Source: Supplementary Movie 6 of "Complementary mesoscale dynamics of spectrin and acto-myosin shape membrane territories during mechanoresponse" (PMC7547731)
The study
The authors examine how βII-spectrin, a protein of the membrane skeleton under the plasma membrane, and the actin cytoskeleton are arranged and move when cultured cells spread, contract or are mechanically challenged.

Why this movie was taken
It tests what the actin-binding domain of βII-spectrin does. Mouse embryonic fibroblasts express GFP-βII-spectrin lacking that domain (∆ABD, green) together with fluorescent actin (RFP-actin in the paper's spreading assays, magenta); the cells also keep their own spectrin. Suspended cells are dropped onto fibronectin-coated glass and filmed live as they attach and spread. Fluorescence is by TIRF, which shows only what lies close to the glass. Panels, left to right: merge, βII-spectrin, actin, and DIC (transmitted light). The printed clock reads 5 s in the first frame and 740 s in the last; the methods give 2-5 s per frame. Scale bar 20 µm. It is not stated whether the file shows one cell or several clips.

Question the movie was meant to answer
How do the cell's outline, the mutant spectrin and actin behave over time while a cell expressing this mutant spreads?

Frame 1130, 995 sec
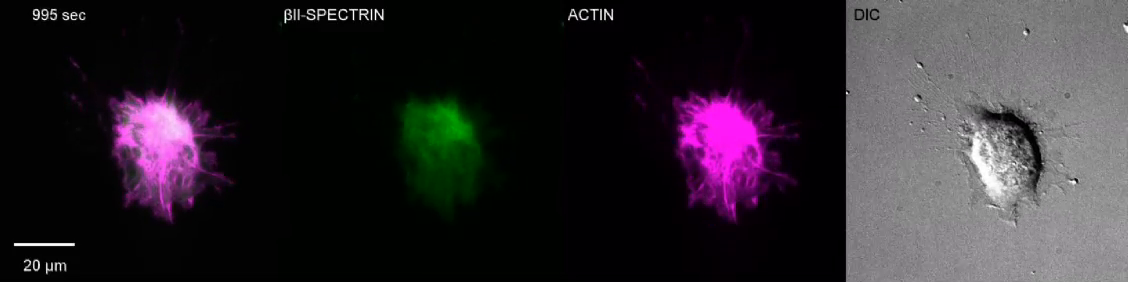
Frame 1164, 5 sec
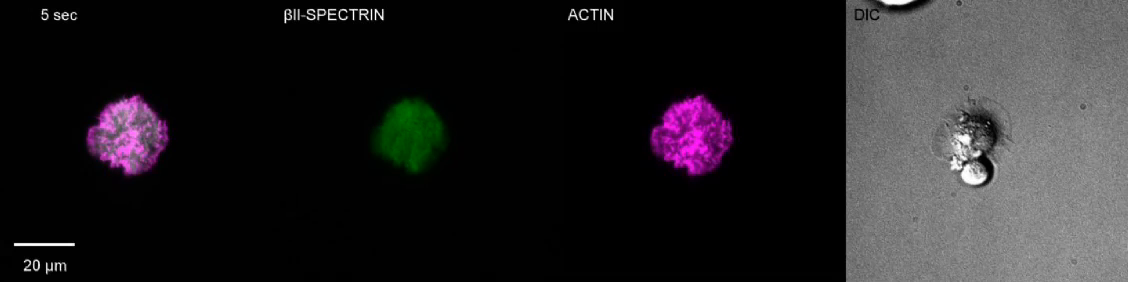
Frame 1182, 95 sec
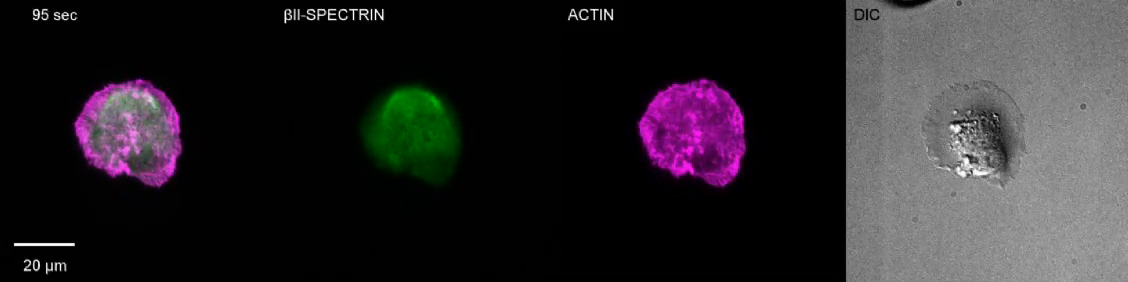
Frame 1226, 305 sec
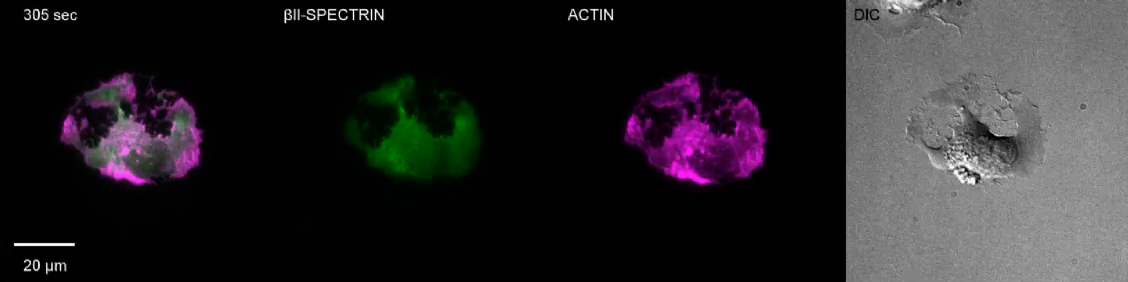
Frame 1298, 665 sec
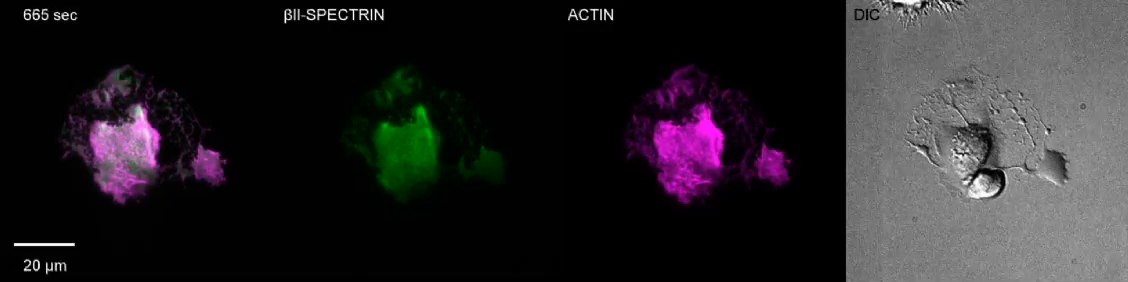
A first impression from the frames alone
The spread sheet opens from inside while its outer rim stays in place. Seen: an opening appears within about 15 s at 245 s, a second by 260 s, and both enlarge while strands and islands of rim remain. Both fluorescent proteins vanish there and DIC shows matching crater edges. Inference: these are true holes through a thin sheet, a failure mode different from the edge-first retraction of the other two cells. Known from other work: endothelial cells open transcellular tunnels when contractility falls and the cell spreads thin. A full-length spectrin fibroblast in a companion clip also opens holes, so a mutant effect is not established, but hole opening in spreading fibroblasts is unexplained by the background.

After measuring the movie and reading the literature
Some spreading fibroblasts open gaps from inside
In two of six filmed fibroblasts with a mutant spectrin, and in one example cell each with full-length spectrin or another mutant, the thin spreading sheet opened from the inside while much of the outer rim stayed attached, resembling large holes already known in over-stretched cells.

The tests that would prove perforation or its cause, a membrane dye, altered contractility and a light-dose control, are absent from these clips. What follows is morphology.

A fibroblast flattening on fibronectin advances as a thin sheet around a thicker body. In cell 6, the last of six ∆ABD cells in the file, that sheet fails from within. It is continuous at 230 s. At 245 s a first gap lies behind a faint remnant of rim, enclosed at only 1 of 5 thresholds, so it may be a deep notch. At 260 s a second gap appears on the left flank, enclosed at 3 of 5 thresholds and at 4 of 5 by 275 s. Total gap area reaches 162 µm² at 290 s, dips to about 150, then rises to 276 µm². The outer edge holds or advances.

Are these holes, or cytoplasm lifted out of the TIRF field? In cell 6, DIC over the same pixels climbs from 20 grey units below bare glass at 230 s to 2 below at 290 s, with matching crater edges. About 5 units of that rise precede the gaps. In cell 2 the first fluorescent hole still had sheet-like DIC at 115 s and reached glass level at 130 s, so lifting may come first. Faint fluorescence and DIC texture persist in the gaps. Complete opening is likely, not proven.

The event occurs in 2 of 6 ∆ABD cells here; the other four retracted from the edge at the frames sampled, where brief holes could be missed. It is not mutant-specific: in Movie 5 one full-length cell and one ∆PE cell open holes reaching about 200 and 450 µm², while the ∆ABD clip there does not. The cells in Movies 1-3 show nothing comparable at sampled frames. Cells were selected by the authors, so no frequency follows.

The paper partly has it. Movie 5 calls the events 'cracks', and Supplementary Fig. 5 pictures the full-length and ∆PE holes as retractions. For ∆ABD the text describes collapse of protrusions and Fig. 6 plots area. Interior opening in ∆ABD cells is not stated in the passages read.

The kind is known: mDia1/3-null fibroblasts form tension-induced macroapertures with imaged membrane rupture, and RhoA-inhibited endothelial cells open tunnels explained by dewetting. Placing these gaps in that class is my inference from shape and timing. What remains new is only the setting, early spreading, including one cell with full-length spectrin. Observation sound; significance modest.

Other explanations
1. Lift-off with intact membrane throughout (about 15%); lift-off as the first step is more likely than that. For: TIRF dims in the same way; cell 2 DIC lags fluorescence by up to 15 s. Against: DIC reaches bare-glass level in both cells. A membrane film too thin for DIC is not excluded.
2. Edge notch cutting inward, the authors' 'retraction' (about 40% for the first gap of cell 6; about 10% for all gaps). For: first gap enclosed at only 1 of 5 thresholds; the ∆PE hole starts beside a notch. Against: second gap of cell 6 and first hole of cell 2 are enclosed when first seen.
3. Photodamage as trigger: cannot tell (about 20% contributing). For: repeated two-colour TIRF, blebs and debris. Against, weakly: Movies 1 and 3 cells do not open comparably, but light doses are unknown.
4. ∆ABD required as cause (under 5%): 1 full-length and 1 ∆PE cell open holes. ∆ABD changing the frequency: not testable, cells selected by the authors.
5. Display, focus, bleaching or splice artefact (under 2%): checks.

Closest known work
Nearest: PMC11524191 (passages opened). mDia1/3-null fibroblasts, hyperstretched, form tension- and contractility-induced macroapertures, with membrane rupture imaged by EGFP-CAAX. Same: large openings in flat fibroblasts. Differs: formin loss and stress-fibre rupture in well-spread cells; here minutes-old spreading cells, no membrane marker, and one case with full-length spectrin. Left as new: only the setting, early spreading of spectrin-expressing fibroblasts.
PMC10959525 (passages opened): RhoA-inhibited endothelial cells open tunnels, explained by tension-driven dewetting. Same: openings widening in a thin sheet. Differs: cell type and trigger.
PMC5490010 (not opened, abstract only): actomyosin cable and ezrin limit tunnel widening.
PMC7547731 (source, passages opened): full-length and ∆PE holes shown as cracks or retractions.

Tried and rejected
The first hole finder on Movie 5 found none in cells with visible holes, so its null does not count; redone at lower thresholds, where a lower-left background region is an artefact. In a check enclosure relies on morphological closing. Fixed-threshold segmentation of cell 6 missed the first gap as enclosed; a sweep showed enclosure depends on threshold. Margin-shape difference between variants: rejected, see novel case. Three searches gave no closer case. Tests needed but not possible here: membrane dye, light-dose control, contractility change on these variants, unselected hole counts.

